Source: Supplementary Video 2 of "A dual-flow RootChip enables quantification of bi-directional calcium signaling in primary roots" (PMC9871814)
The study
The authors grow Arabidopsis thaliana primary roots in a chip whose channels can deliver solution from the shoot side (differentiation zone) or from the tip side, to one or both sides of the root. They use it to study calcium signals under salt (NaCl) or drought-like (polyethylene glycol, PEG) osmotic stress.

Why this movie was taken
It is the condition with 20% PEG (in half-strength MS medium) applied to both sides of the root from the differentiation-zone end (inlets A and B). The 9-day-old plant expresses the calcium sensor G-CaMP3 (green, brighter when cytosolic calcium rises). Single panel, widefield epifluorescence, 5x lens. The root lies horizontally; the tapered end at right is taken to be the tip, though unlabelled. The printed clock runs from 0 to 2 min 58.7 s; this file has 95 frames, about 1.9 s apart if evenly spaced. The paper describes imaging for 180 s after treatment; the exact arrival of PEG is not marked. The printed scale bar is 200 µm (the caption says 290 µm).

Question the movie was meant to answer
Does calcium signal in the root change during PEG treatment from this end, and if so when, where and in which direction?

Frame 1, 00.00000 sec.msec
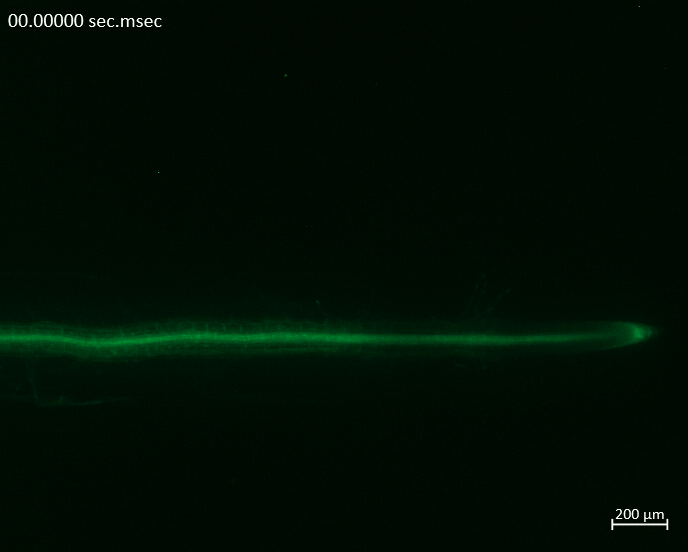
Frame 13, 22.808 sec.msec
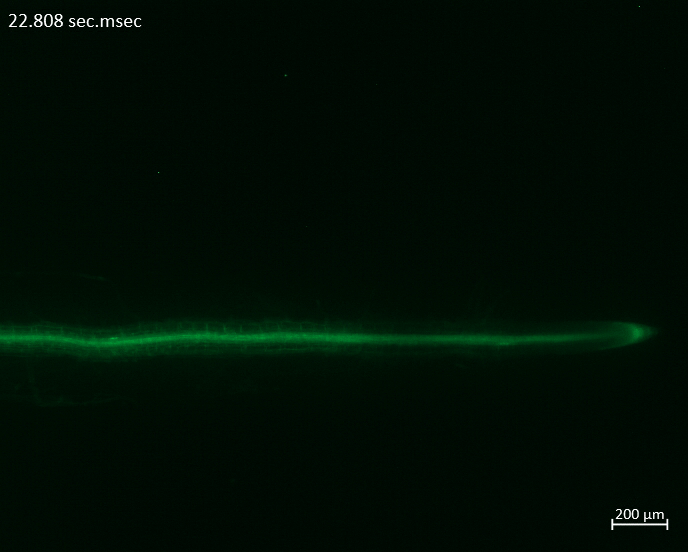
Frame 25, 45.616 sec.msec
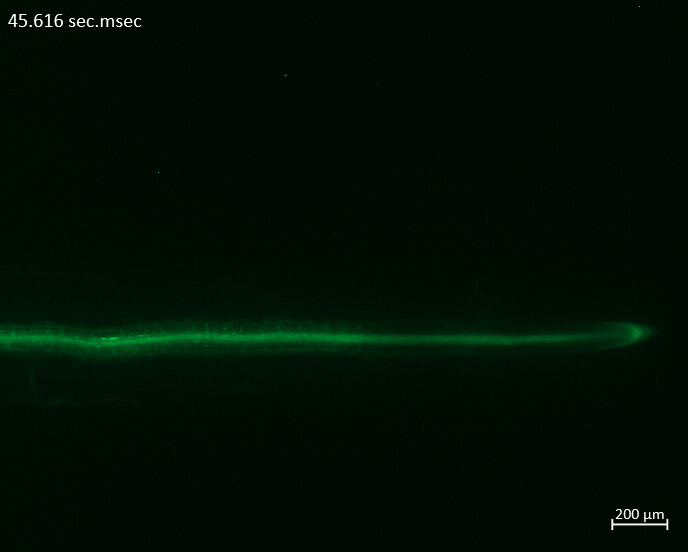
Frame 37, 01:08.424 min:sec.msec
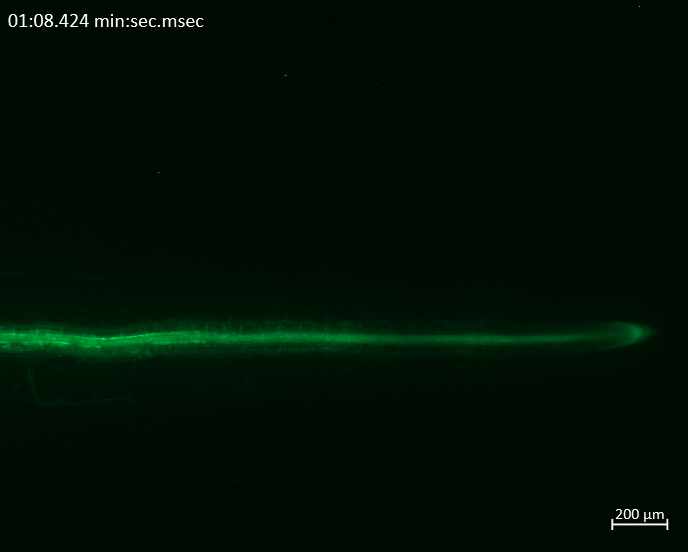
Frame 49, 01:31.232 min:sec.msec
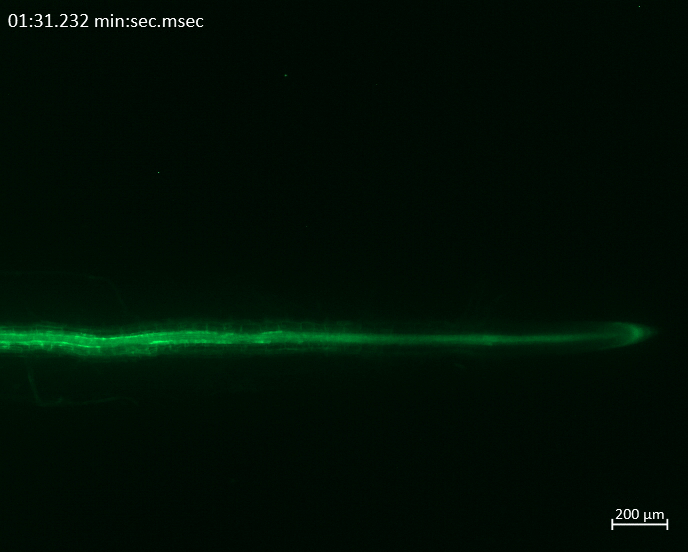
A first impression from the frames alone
The calcium response stalls close to a boundary already visible in the root before any regional response. Seen: from the first frames the resting G-CaMP3 signal steps down at roughly 1 mm behind the tip. The stele is brighter shootward, with outer cell outlines beside it, and thinner, smoother and dimmer tipward. The calcium response slows and ends about 1.1 mm from the tip, within about 100 µm of that step by eye. The notes treat the stall as an endpoint but do not link it to this earlier step. Inference: the responding zone may end at a tissue boundary, such as the start of mature vacuolated cells, a change in plasmodesmatal coupling, endodermal barrier formation or osmosensor/channel expression. That would fit better than a signal that happened to run out there. The step could instead come from focus, illumination, an image-tile seam or lower sensor level. In that case tipward cells might respond but look dim.

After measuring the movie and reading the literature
Calcium response stops near an already-visible root step
In one PEG-treated root the calcium rise almost halts about 1.1 mm short of the tip, beside a drop in resting brightness present from the first frame, but none of four other treated roots shows the same pairing, so the drop cannot be called a barrier.

The test that matters most came out against a general claim: a resting brightness drop beside the response edge occurs in 1 of 5 treated roots. The tests for a tissue boundary (anatomy, a reference protein, a saturating calcium stimulus) cannot be run on these files.

What is seen in the one root is solid. When 20% PEG arrives from the shoot side, calcium rises in the older tissue and spreads tipward. Resting stele signal is flat, then falls about 40%, centred about 1.02 mm behind the tip and shared by stele and outer tissue, at a position stable through the first 15 frames. The front travels at about 10 µm/s, then slows to about 0.9 µm/s from frame 61, ending 1.07-1.14 mm behind the tip. It is still creeping at the end, and sits 40-110 µm shootward of the step centre. The resting stele is not measurably thinner tipward.

Artefact does not readily explain the edge. The same camera columns show no drop in three other movies, and fractional signal beyond the edge stays within 1.03 at a noise of 0.009. One tipward patch brightens 1.27-fold, so the sensor can report there. Focus is only weakly excluded: all tissue layers dim together, outlines fade by eye, and my sharpness measure missed this.

Other roots speak against the step as a barrier. Salt-treated Video 1 has an edge about 1.27 mm from the tip with only a 5% resting change, and that edge is gradual. One-sided PEG Video 6 has an edge beside a step of opposite sign, in tissue that had already responded. Salt-treated Video 5 responds past 1.1 mm toward the tip. Tip-treated Video 4 responds on both sides of sizeable resting steps. Control Video 9 has a 24% resting drop about 800 µm from the tip and no response. The relation between resting and final signal changes sign between roots. An edge near 1.1-1.3 mm is found in 2 of 4 shoot-end-treated roots, both two-sided.

I therefore favour, at about 45%, confinement of the PEG response to differentiated tissue in this root, with the resting step as an accompanying sign. Coincidence with a fading signal is close behind at 35%. Cause and mechanism are untested.

The source text mentions only tipward travel at 11.6 µm/s, but Figure 6A plots step and edge, and its n=5 means show elongation/differentiation lines rising while meristem/elongation lines do not. The nearest other paper opened separates the first apical millimetre from the root-hair zone in ATP responses. What remains new is one measured coincidence in one root.

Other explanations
1. The signal fades or runs out and the nearby step is coincidence (about 35%). For: F/F0 falls in stages shoot-to-tip (about 2.2, 1.45, 1.0), front still creeping at the end, pairing in 1 of 5 treated roots, Video 1 edge without step. Against: tenfold slowing and a final drop from 1.4 to 1.0 in about 30 px.
2. The step is left over from an earlier rise that stopped at the same place (pre-flush, handling) (about 10%). For: Video 1's end state resembles this start state; chips were pre-flushed with control medium; MS solution can itself raise calcium in GCaMP3 roots. Against: F0 is stable in the first 15 frames. Not testable: no pre-flush imaging.
3. Optics: shading, seam or focus (about 7%). Against: no such drop at the same camera columns in Videos 1, 4 and 9; the fall is about 180 µm wide; stele width changes little. For: all radial bands dim together and outlines fade by eye. Focus is only weakly excluded because my sharpness measure had no working positive control. Optics alone would not create an F/F0 edge.
4. Lower sensor level or out-of-focus background masks a tipward response (about 3%). Against: F/F0 limit 1.03 at noise 0.009 and one responding patch. No saturating stimulus.
5. PEG not reaching tipward tissue within the movie (small, unquantified). Authors calculate about 1.8 s filling; delivery along this root was not imaged.

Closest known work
PMC9871814 (source, opened): same root; Figure 6A plots step and edge without remark, and S4 shows the zone restriction as an n=5 mean. 
Nearest other paper: PMC10286661 (opened at passages): Arabidopsis GCaMP3/aequorin roots; ATP responses divide between the first apical millimetre and the root-hair zone, and an apex-started wave diminishes sub-apically. Same: functional division near 1 mm, weakening wave. Differs: ATP, opposite direction, no resting step.
PMC7503278 (opened at passages): cell-type GCaMP3 lines; late (>10 min) NaCl transients in UBQ10 elongation-zone cells, and rises to MS solution alone. Differs: no PEG, no stall mapped in the passages read.
PMC5613247 (opening of abstract only): osmotic calcium responses in Arabidopsis roots; spatial limits not checked.
Left as new: only the measured closeness of the front's slowing to a pre-existing resting step, in 1 root.

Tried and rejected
A check used a wrong centreline and is not relied on; redone in checks. F0 versus final F/F0 along the root correlates 0.68 (main), 0.87 (Video 1), 0.28 (Video 4), -0.03 (Video 5), -0.73 (Video 6) and 0.33 (control): no consistent sign, so resting brightness does not predict response. The cortex sharpness measure did not pick up outlines visible by eye, so I withdraw it as evidence against focus. Fixed camera shading tested and not supported. Automatic curves for Videos 5 and 6 include moving tissue and whole-frame flicker and are used coarsely. Videos 3, 7, 8 and 10 not opened (five-movie limit). No other root with the identical treatment is available as a movie. Five searches found no report of the coincidence, a limited search.

